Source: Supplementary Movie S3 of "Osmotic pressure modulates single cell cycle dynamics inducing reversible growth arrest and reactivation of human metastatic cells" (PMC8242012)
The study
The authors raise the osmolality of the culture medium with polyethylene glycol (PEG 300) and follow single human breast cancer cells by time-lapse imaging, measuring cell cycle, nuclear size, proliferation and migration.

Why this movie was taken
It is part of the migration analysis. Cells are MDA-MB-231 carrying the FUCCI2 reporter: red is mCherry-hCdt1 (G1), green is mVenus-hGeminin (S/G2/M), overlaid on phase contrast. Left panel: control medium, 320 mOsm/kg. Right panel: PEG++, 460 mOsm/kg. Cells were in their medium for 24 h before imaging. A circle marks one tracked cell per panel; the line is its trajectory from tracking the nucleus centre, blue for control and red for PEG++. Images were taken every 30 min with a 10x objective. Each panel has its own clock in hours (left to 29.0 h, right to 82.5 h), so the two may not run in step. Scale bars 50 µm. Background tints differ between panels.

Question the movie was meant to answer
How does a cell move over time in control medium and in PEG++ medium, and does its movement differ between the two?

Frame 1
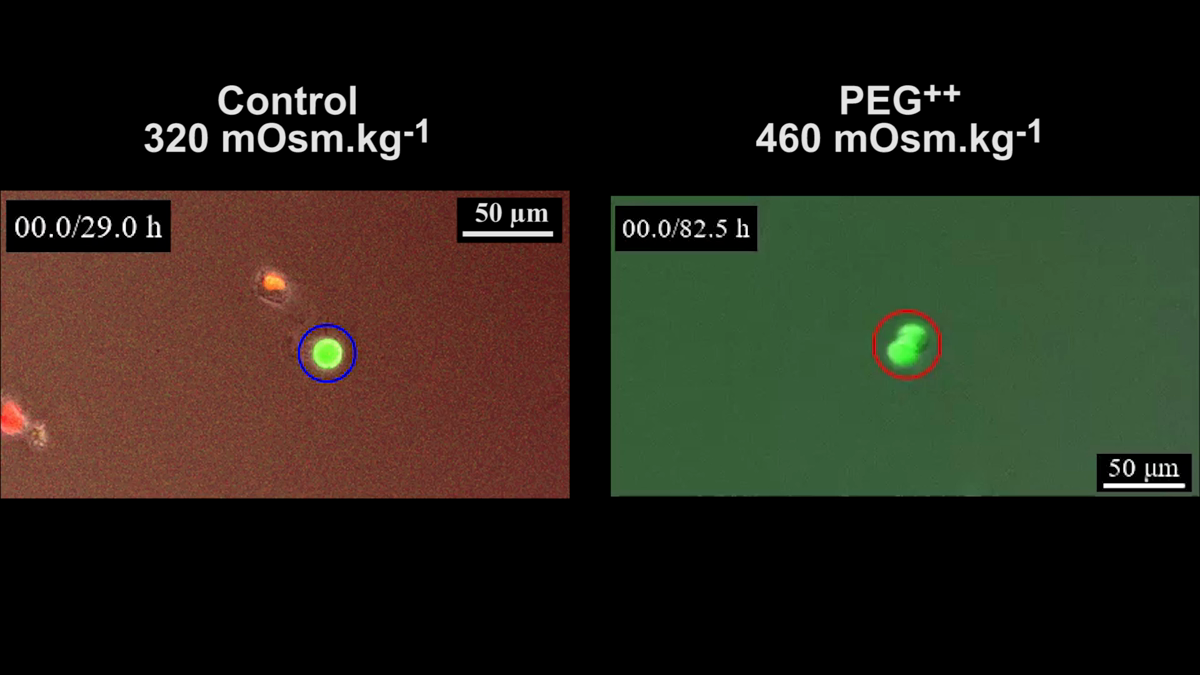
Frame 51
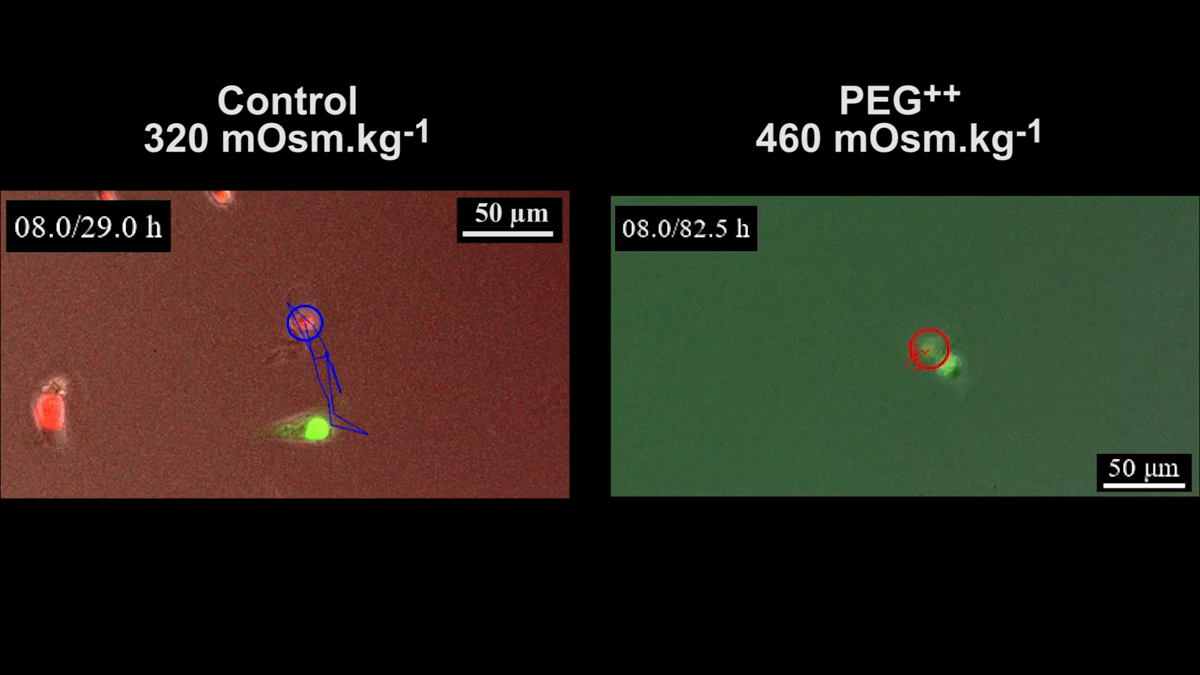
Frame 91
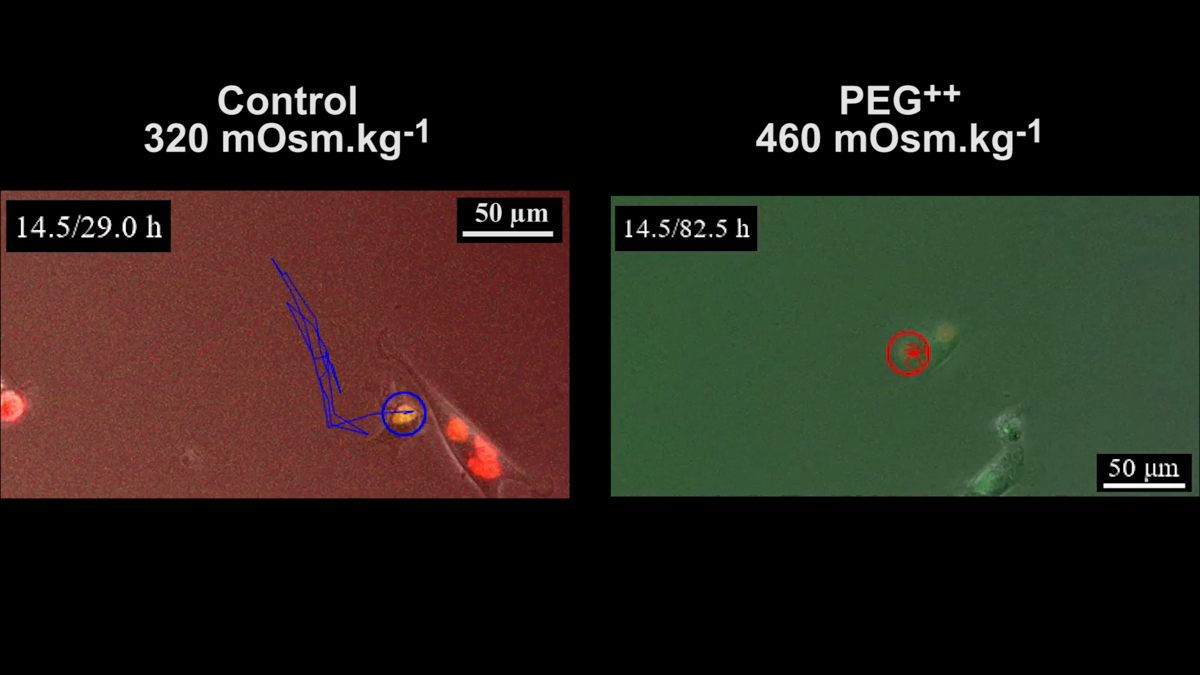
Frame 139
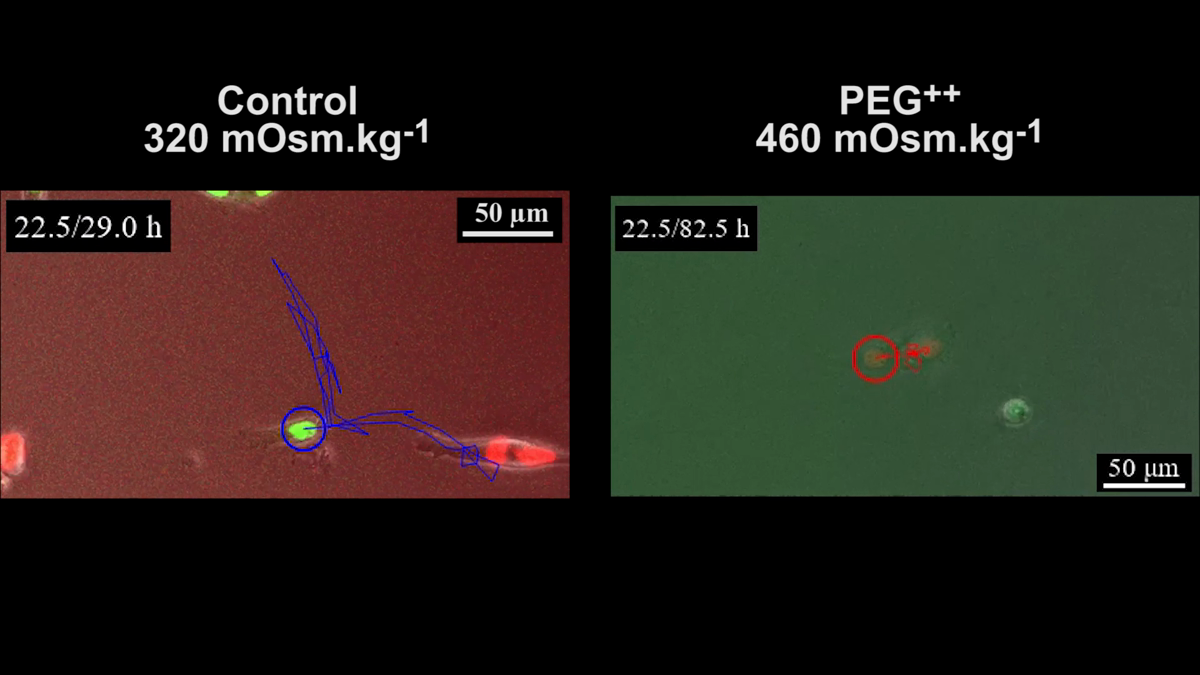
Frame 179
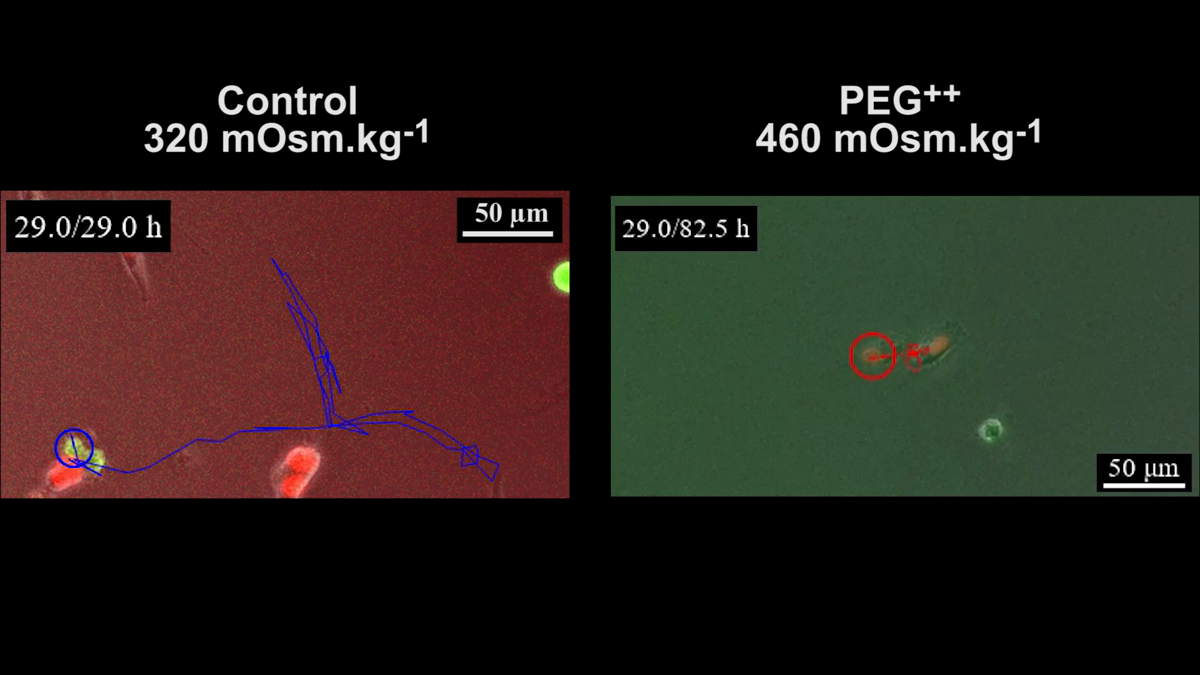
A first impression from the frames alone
Reporters equalise between two control cells within about an hour of contact, as expected from cell fusion. Seen: a bright hGeminin cell lies beside an arriving hCdt1-positive cell around 9-10 h; by about 11-11.5 h their adjacent nuclei are mixed; by 14 h clustered nuclei in one elongated body are hCdt1-dominated. Established: a G1/S transition is not that fast and would remove hCdt1 rather than hGeminin; in fused cells, G1 cytoplasm can impose APC/C activity on another nucleus. Inference: spontaneous fusion with G1 cytoplasm destroying the partner's hGeminin fits best. If correct, an S/G2 nucleus was driven into a G1-like reporter state without mitosis.

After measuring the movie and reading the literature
Two control cells appear to fuse, turning G1-like
Once in this movie, an untreated cancer cell in S/G2 appears to merge with a two-nucleus G1 cell within half an hour; its S/G2 marker spreads to the G1 nuclei and about nine tenths of it is then lost over four hours, with no mitosis seen.

The limits come first. This is one event, without a membrane or DNA label, in clipped 8-bit display images taken every 30 minutes. The tests that would settle mechanism cannot be run here.

Within those limits the observation holds. In the control panel a cell with one hGeminin nucleus (S/G2 by reporter) is met at 9.5 h by a cell with two hCdt1 nuclei. At 10.0 h there are two bodies with a bright waist in the phase signal; at 10.5 h there is one outline. Over that step green in the distal former G1 nucleus, which lies apart from the green one, rises from about 20 to 95, and it reaches 122 at 11.0 h. Red appears in the partner nucleus later. That lag, and a faint green rise in the red nuclei already at 10.0 h, do not fit instantaneous mixing at the moment the outlines merge.

Total nuclear green then falls from 159 to 19 by 14.5 h, half-life about 1.2 h, whereas red does not fall (96 before, 102-160 after). One nucleus keeps some green. Summed nuclear area drops at 10-11 h, probably because nuclei overlap, so the former S/G2 nucleus cannot be followed alone at 11-12 h. Three red-dominated nuclei share one body until 14.5 h. No mitosis is seen.

Full fusion is the best reading (0.85). Overlap cannot colour a separate nucleus and then fade. Coincident G1/S entry would end green, as in the tracked cell. A swap of cells between images and a narrow bridge remain possible but less likely. Degradation by APC/C-Cdh1 supplied by the G1 partner is economical but untested (0.65); stopped synthesis or fusion stress would also lower green.

No repeat was found: 0 of 74 screened candidates in S1 and S4. The positive control found this event alone but used lower thresholds, so the absence says little about frequency. Ordinary S1 cells often turn yellow between frames; only sharing followed by reversal is informative.

The paper's searched text and supplement do not mention fusion, and Figs 3 and 2 plot migration and single-nucleus cycles. Figs 1, 4, 5 and 6 were not opened. The nearest paper opened, PMC13761059, forces MDA-MB-231 fusion with Syncytin-1 and calls spontaneous fusion infrequent. What is left as new is one live FUCCI record of a G1-like outcome in an apparent homotypic fusion. The next test is whether such nuclei lose endogenous Geminin and re-replicate.

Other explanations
Stacking or channel overlap, 0.03: does not put green in a separate distal nucleus or make green fade later; cells do not separate with their original colours up to 14.5 h. Cell swap in a 30-min gap, 0.04: not excluded by continuous imaging, but place and nuclear number match on both sides. Coincident G1/S entry of the red nuclei, 0.015: the tracked cell goes yellow to green and stays green, here yellow returns to red. Many ordinary S1 cells turn yellow between two frames, so the jump alone is not diagnostic. Damage-induced loss in the green cell alone, 0.015: does not colour the other nuclei. Nanotube or narrow bridge without full fusion, 0.05: not excludable at 10x. For the green loss, given fusion: ordinary turnover after stopped synthesis, or damage/fusion stress switching on APC/C, together about 0.35; not separated from G1-partner activity by any test here.

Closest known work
Nearest opened: PMC13761059 (passages): Syncytin-1-driven fusion of MDA-MB-231 with M13SV1 breast epithelial cells; states that spontaneous fusion between the lines is too infrequent to quantify well. Same: fusion of this line. Differs: forced, heterotypic, and no cell-cycle reporter outcome in the passages read. Not opened, abstracts only: PMC8198754, PMC6406489, PMC5795285 (spontaneous MDA-MB-231/MSC fusion, rare); PMC10112890 (syncytin-mediated tubes passing protein between cells, MDA-MB-231 among those tested); PMC6721583 (asynchronous multinucleated cells). Recalled, not opened: Rao and Johnson 1970 heterophasic HeLa fusions. Left as new: one live FUCCI record of a G1-like outcome after an apparent spontaneous homotypic fusion. Seven searches returned no such record; they match only titles and abstracts of open papers.

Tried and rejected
Later fate: the trinucleate body leaves the crop after 15 h. Red multinucleate cells return at 18.5-20 h (about three or four red nuclei together) and 22.5-29 h (two nuclei resolved in a large cell, with a small yellow body beside it at 25 h). Identity cannot be carried over; if the later two-nucleus cell is the fusate, it would count against a stable trinucleate cell. Repeats: 0 of 74; S1 PEG++ clusters at f163-166 and f16-26 are saturated and unresolved. Strict reporter conservation: not testable because of clipping.

